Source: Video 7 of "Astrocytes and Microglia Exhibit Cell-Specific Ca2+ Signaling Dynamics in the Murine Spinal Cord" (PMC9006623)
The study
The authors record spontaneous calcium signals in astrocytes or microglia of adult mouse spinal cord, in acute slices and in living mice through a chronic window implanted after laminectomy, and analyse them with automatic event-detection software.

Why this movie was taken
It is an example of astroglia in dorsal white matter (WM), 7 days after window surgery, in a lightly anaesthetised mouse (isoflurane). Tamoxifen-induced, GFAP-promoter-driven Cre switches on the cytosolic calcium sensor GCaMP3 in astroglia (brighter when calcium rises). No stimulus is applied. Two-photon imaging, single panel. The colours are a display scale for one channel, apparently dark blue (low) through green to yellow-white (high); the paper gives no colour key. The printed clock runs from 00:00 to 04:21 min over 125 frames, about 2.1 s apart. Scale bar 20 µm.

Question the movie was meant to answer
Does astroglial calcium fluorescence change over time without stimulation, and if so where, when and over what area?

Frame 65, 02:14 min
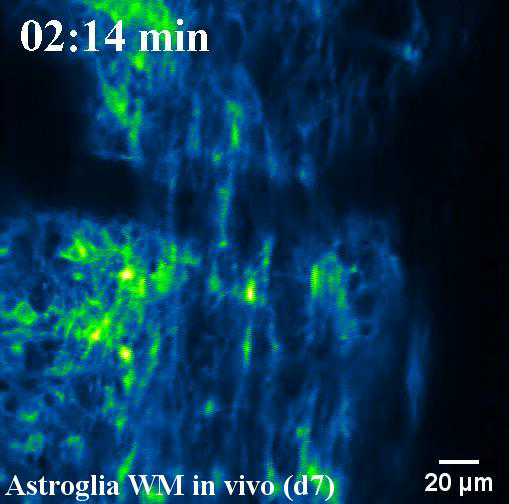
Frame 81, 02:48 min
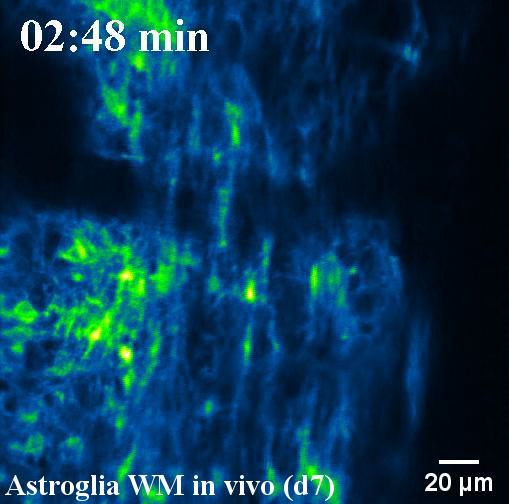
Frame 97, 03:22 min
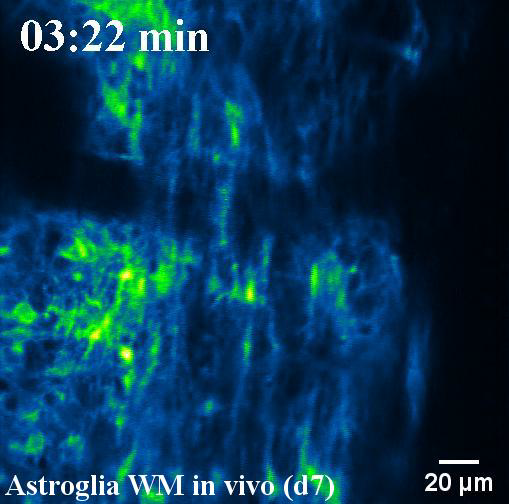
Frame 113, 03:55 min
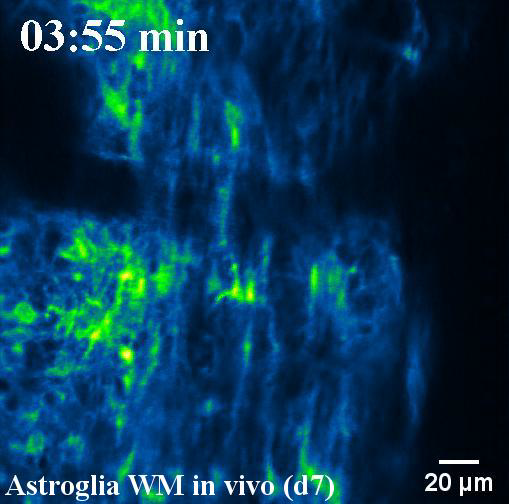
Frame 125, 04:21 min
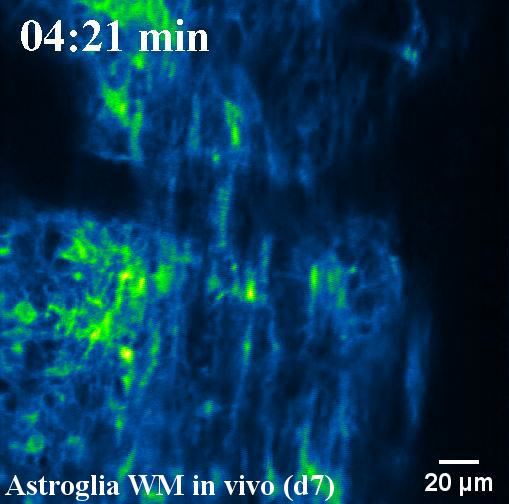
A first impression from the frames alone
One process fires four escalating calcium rises, and the last two recruit the whole branch. Seen: this branch was steady until about 03:07. It then rises modestly near 03:17 and 03:43, each time falling only partway. It jumps within one frame interval between 03:49 and 03:51, peaks at 03:53, falls, and peaks again at 04:10 over about 30 by 18 µm. The adjacent elongated spot and the processes across the vessel band barely change. Established: store release can be regenerative, and IP3 receptors are sensitised by moderate calcium. Inference: the small early rises may prime the compartment until it crosses a threshold, giving an oscillation of about 17 s confined to one branch. A strengthening local axonal or ATP input would look the same. One site with four rises cannot show that the growth is systematic.

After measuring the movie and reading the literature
One astrocyte branch: two weak, then two strong rises
In living mouse spinal cord, one small astrocyte branch that had been steady for three minutes gave two weak calcium rises and then two strong ones that lit all of it; the paper already plots this branch's trace, and nothing shows that the weak rises caused the strong ones.

What cannot be settled comes first. Cause is untested: there is no drug, reference channel, fast or volume imaging. The test of priming that can be run came out null. Over four events the size of a rise does not follow the level before it (rho 0.4 in the bead, 0.0 at the junction), and in five movies the mean relation lies between -0.25 and 0.10.

What is seen is one branch and four events. For three minutes this thin astroglial process beside the brightest spot is flat. Near frame 91 a bead on its upper limb brightens and the junction below follows. A second weak rise peaks near frames 105-107. Between frames 110 and 111 the junction doubles, a step of 0.36 where the largest comparable step elsewhere is 0.06. It falls, then fires again at frames 117-120 with a double peak. Active area grows from about 320-390 to 850-930 pixels, and the curved limb joins clearly only in the last two, though it wavers slightly before. The field does not shift.

"Four escalating rises" is too strong. Peaks climb in the bead and neck, but the junction gives two equal weak events, then two similar strong ones. Above its own trough, event 2 is smaller than event 1 at both places.

Against simple priming, the first strong event began from a lower level than the second weak one. For it, the fourth event began from the highest level and bead peaks track the prior level (rho 0.8), though that measure is partly automatic. Growth in other movies is near chance: 5 of 23 sites at d1 against 2.8 expected, 0 of 6 at d2, 1 of 35 in slice, 0 of 38 in microglia; the d1 excess shares one field-wide event. The nearest neighbours are not perfectly still: correlation with the junction is high close by and fades by 50 pixels, as blur or spread would give.

One detail remains. The bead leads in 2 of 2 weak events and the junction in 2 of 2 strong ones, the latter by less than a frame. This is a lead from one branch, not a rule.

The authors had this branch: Figure 4E outlines it as one region, picks 03:53, and plots an early bump and later tall peaks of similar height. Nearest outside work shows local events that expand past a spatial threshold in cortex; in hippocampus recent activity lowers spread, opposite to priming. Overall: real, already plotted, ordinary in kind, mechanism open.

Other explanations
1) Threshold priming by earlier small rises, about 12%. For: the weak ones come first; steep onset; bead level stays raised; event 4 starts high. Against: event 3 started lower than event 2 (junction 1.18 against 1.27 x base) yet rose over seven times more there and 2.4 times more in the bead; no relation between pre-level and rise in five movies. Two small then two large has a 1 in 6 chance order. Store filling or IP3 is invisible here and could still prime.
2) Growing external drive (axonal glutamate, ATP, or unseen parts of the cell), about 22%. For: the lead shifts from bead to junction; nearest neighbours correlate. Against: the right process stays flat. Not testable here.
3) Slow focal drift, about 10% as contributor to the slow part. For: neighbours dim and the view changes. Against: cannot make two fast cycles in one branch.
4) Motion, display or denoising artefact, about 3%. For: row jitter; the paper's denoising and temporal median filter could alter onset timing if used for the video. Against: no shift, jitter equally strong in quiet frames.

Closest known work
PMC9006623 (source, opened): same branch and events as one trace; no order within the branch, no priming.
PMC11649242 (opened at passages), nearest outside work: cortical astrocyte calcium stays in domains of the arbor until more than about 23% is active, then spreads through the cell, needing IP3R2. Same: local or expanded events. Differs: sensory drive, whole cell, cortex.
PMC11089000 (opened at passages): in hippocampus some events start in distal processes and fail, others reach the soma; at low arousal, higher activity in the prior 20 s goes with less spread. Same: conditional spread. Differs: opposite to the priming proposed.
PMC3468146 (opened at passages): two-photon calcium imaging of living mouse spinal astrocytes with paw stimulation; the passages read give no branch-level sequence.
PMC7170846 and PMC7611967 (abstracts only): astrocyte nodes and shafts; white-matter astrocyte calcium and ATP release.
Left as new: only the possible shift of leading point between weak and strong events in one white-matter branch.

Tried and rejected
- Lateral motion (at most 0.15 px); repeated frames (none).
- Display scaling: order of sizes at 3 places and sign of the lead are unchanged in four scalings.
- Priming by residual level: null or against in the branch and in five movies.
- Systematic growth: near chance except d1.
- "Neighbours do not change" as an absolute: rejected; the nearest ones follow weakly, falling with distance.
- Linear calcium amplitude: not recoverable from a colour-mapped, compressed file.

